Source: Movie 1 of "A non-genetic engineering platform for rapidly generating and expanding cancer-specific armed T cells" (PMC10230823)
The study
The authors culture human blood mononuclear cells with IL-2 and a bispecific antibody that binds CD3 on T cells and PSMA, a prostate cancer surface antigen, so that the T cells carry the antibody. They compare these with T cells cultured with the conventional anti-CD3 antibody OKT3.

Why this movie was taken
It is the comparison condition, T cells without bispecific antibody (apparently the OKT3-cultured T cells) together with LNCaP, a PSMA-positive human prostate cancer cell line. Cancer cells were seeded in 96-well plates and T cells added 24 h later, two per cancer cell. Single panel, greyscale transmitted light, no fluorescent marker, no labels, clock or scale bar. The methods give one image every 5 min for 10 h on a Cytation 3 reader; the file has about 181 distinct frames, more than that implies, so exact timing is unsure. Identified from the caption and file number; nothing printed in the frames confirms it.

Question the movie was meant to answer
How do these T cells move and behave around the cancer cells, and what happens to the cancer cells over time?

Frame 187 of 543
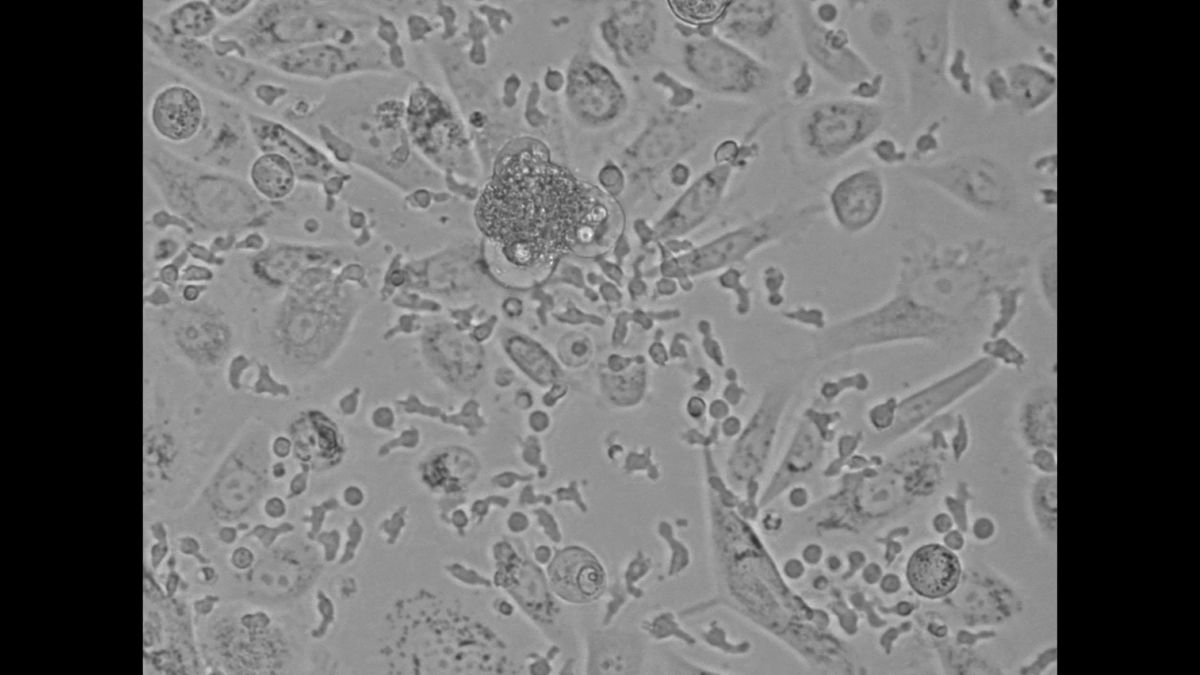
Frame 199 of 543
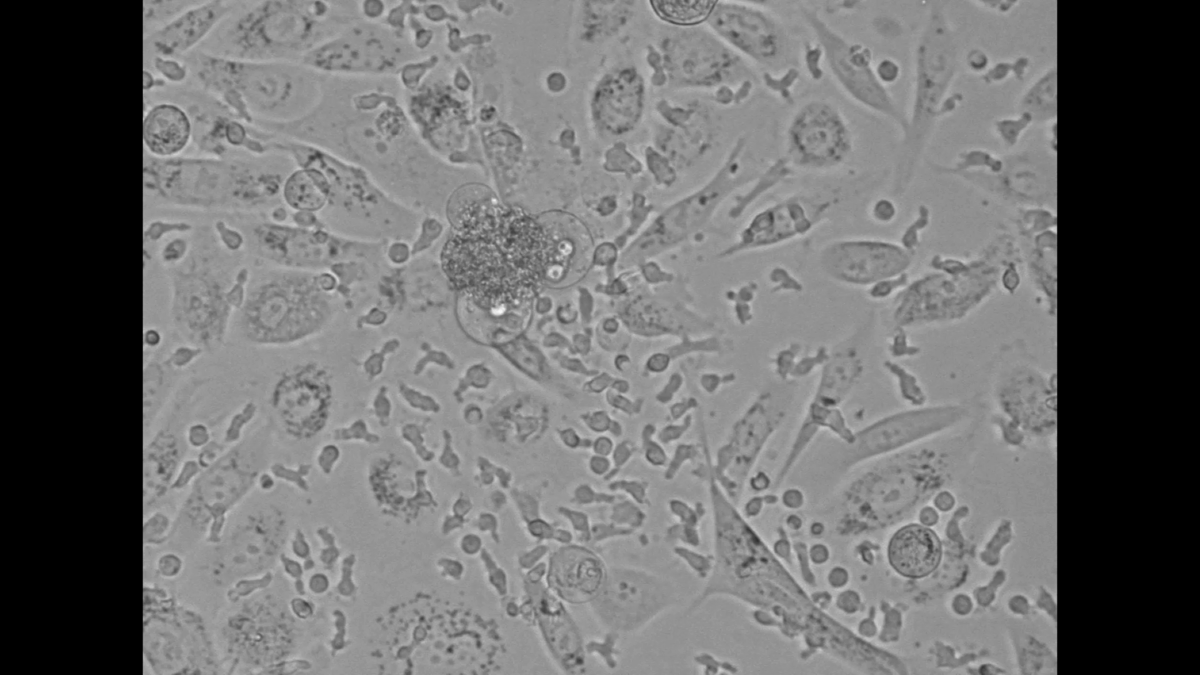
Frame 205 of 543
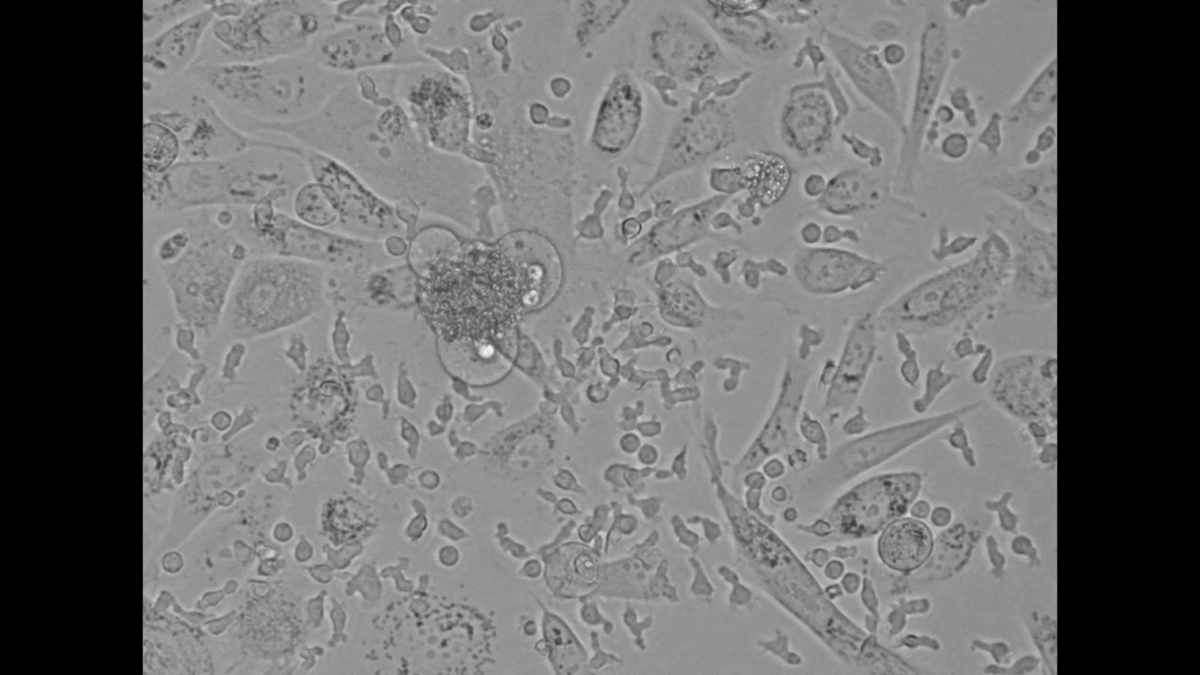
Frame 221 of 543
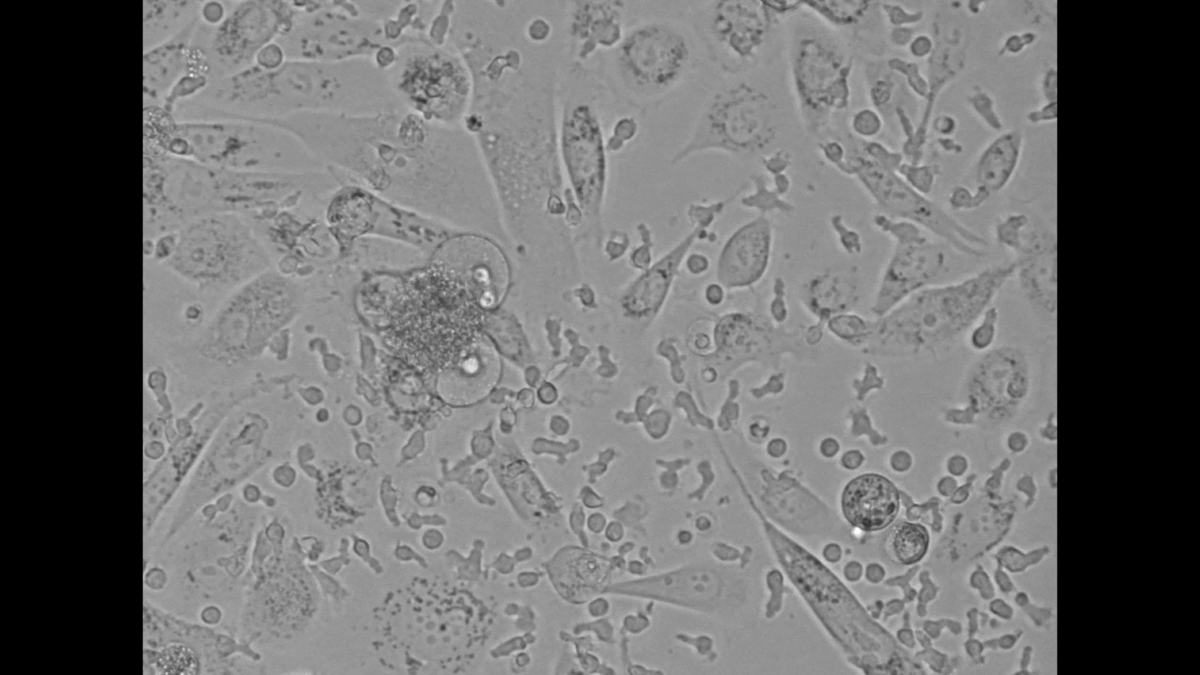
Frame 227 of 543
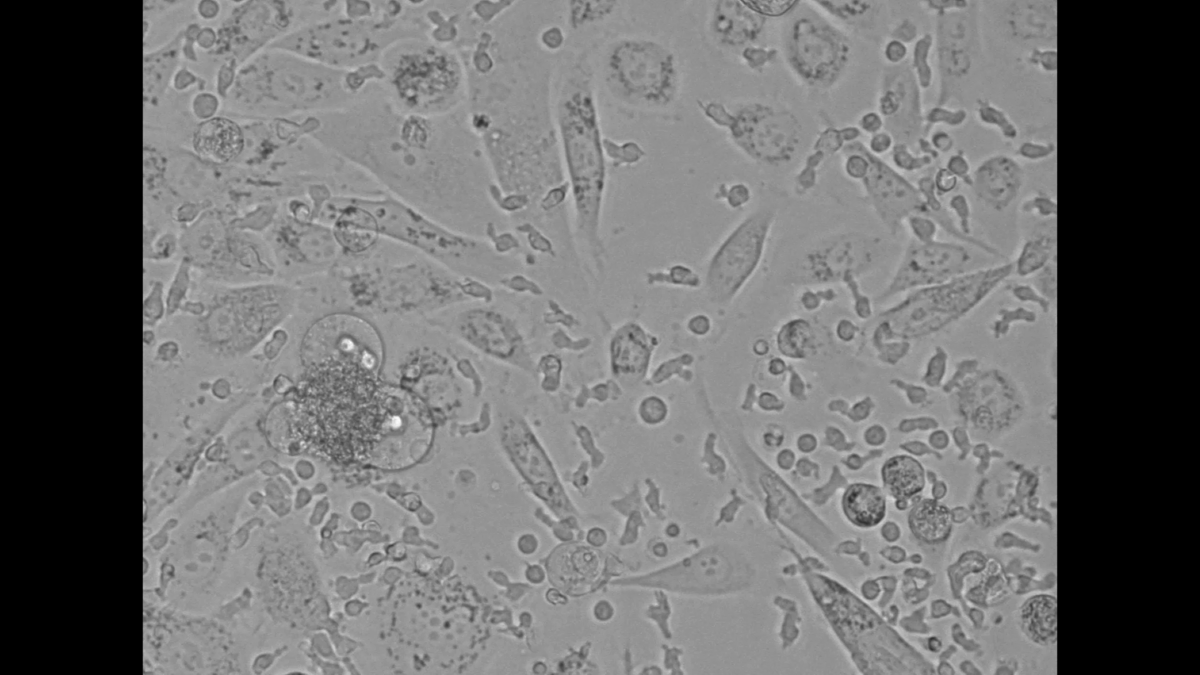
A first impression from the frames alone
Long-lived tethered spheres neither divide, respread nor drift away. Seen: a sphere larger than a T cell sits on the same granule-rich cell in the close-ups from about frame 186-199 through 417 and shifts with it. A second sphere accompanies it from about frame 239-263, and two similar spheres remain near the end. T cells and bright globules touch them at times (about 294, 355-371, 505-525). The notes describe dividing spheres and drifting bodies but not this third class. Mitotic spheres here cleave after five to nine images, so dozens of images round is not normal mitosis. Inference: they may be mitotically arrested, non-adherent but living, partly engulfed, or dead cells held by a neighbour. If T cells injured them, this would be a killing-like outcome missed by looking only for rings and collapse. Continuity between sampled frames is inferred.

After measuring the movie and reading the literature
Round cells ride neighbours for hours
One of two round cells was followed through 157 of 157 images without dividing or flattening, and the second probably did the same, but these look like ordinary loose or dead cells and the file appears to be mislabelled.

What cannot be tested comes first. The movie has one transmitted-light plane, no dye and no T-cell-free partner, so viability, chromatin, engulfment and T-cell cause remain open. Fig S6, probably the stills of this experiment, could not be opened.

Adherent tumour cells normally round up to divide and then respread. The first reader noticed two round bodies at upper left that did neither. For sphere A this holds in 157 of 157 images, frames 73 to 541; it was round when it entered. For sphere B it probably holds from 169 to the end, about 125 images, but B is clipped at 208-220, the tracker lost it several times, and an overlap at 454-466 was joined by eye. At 5 min per image A lasts about 13 h; the interval is unproved for this file.

Division is visible here when it happens. Two of two round cells watched beside the spheres divide, one between them at 451-454, whose daughter seems to spread beneath B, and one at 511-520.

'Tethered' is too strong. Motion correlates with the underlying texture at only 0.29-0.64 over A's whole track, up to 0.81 for part of it, and residual slip nearly equals the step size. B moves between underlying cells. They look like loose passengers. Entosis lacks a visible vacuole, crescent nucleus or shrinkage, though a shallow cup is not excluded. Dead swollen cells or living cells that failed to reattach fit best; the evidence does not separate them. T cells touch both at times, with no visible consequence by eye; dwell time was not measured.

The condition is in doubt. In three of three LNCaP-format files opened, the Fig 3D panel matched by eye is not the captioned one: file 2 matches OKT3, file 5 scFv-scFv and file 6 hole-knob. This file shares format, image count and cell appearance with files 7 and 10. It is therefore probably PC-3, arm unproved, which undercuts a missed-killing reading in an OKT3/LNCaP control; the paper says PC-3 is not attacked.

One similar body in each of files 7 and 10 was seen by eye in spaced samples; the automatic count failed its control, so no frequency is claimed.

Viable floating cells in adherent cancer lines (PMC8124513) and cells resting on or entering others (PMC5624876) are already described. What remains is one firm and one probable instance of an ordinary behaviour, plus a warning about the file labels.

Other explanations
1. Entosis or partial engulfment (0.12). For: a cell margin crosses A's disc at 190-300; texture correlation up to 0.81. Against: no visible vacuole, crescent host nucleus or shrinkage; B changes host. A shallow cup cannot be excluded without z-planes.

2. Mitotic arrest (0.08). For: round, not dividing. Against: coarse particulate interior, unlike the smooth round cell that divides beside them. No chromatin marker, so not excluded.

3. T-cell-injured target (0.05). For: T cells and bright globules touch both at times. Against: both arrive round; no visible change follows contact, by eye only; the cells are probably PC-3, which the paper says are not attacked. Not excluded.

4. Several cells misread as one. Largely excluded for A; possible for B at 208-220, 286-289, 454-466 and 517-535.

5. Normal mitosis: excluded for A by duration, probably for B.

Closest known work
Nearest, opened in part: PMC8124513. Adherent cancer lines C33a, SW620 and HeLa shed round floating cells, many viable, mostly during or just after division, which can reattach; time lapse. Same: round non-adherent cells coexisting with a monolayer. Differs: other lines, viability measured, reattachment seen, no T cells.

PMC5624876, opened in part: entosis in A431 and MCF7, stages of about 1, 7, 3, 3 and >24 h; under brefeldin A, rounded cells in a crater-like dent on a spread cell. Same: round cell on or in a spread cell for hours. Differs: no vacuole, crescent nucleus or shrinkage seen here; no drug.

PMC3312890, search abstract only, not opened: astrocytes engulf dead cells and migrating neurons contact free-floating corpses.

Left as new: only the instance, one fully and one probably tracked sphere in this co-culture. No new mechanism.

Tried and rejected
Greedy circle tracking drifted at the start for A; replaced by hand-seeded paths with a crop of every image. A detector check near the tracked paths hit A in 57 of 57 sampled images and B in 55 of 63, but at a low threshold giving 223 detections per image, so it is weak support. Host-motion analysis failed on an option error, was rerun; the interior-texture measure in the failed call gave no result and was not repeated. The census of long-lived circles failed its control: it found only part of A, missed B and followed false objects; not used. Cross-file correlations of 0.97 came from black borders; interiors give 0.02-0.03. T-cell dwell time and granule motion as a death test were not measured.

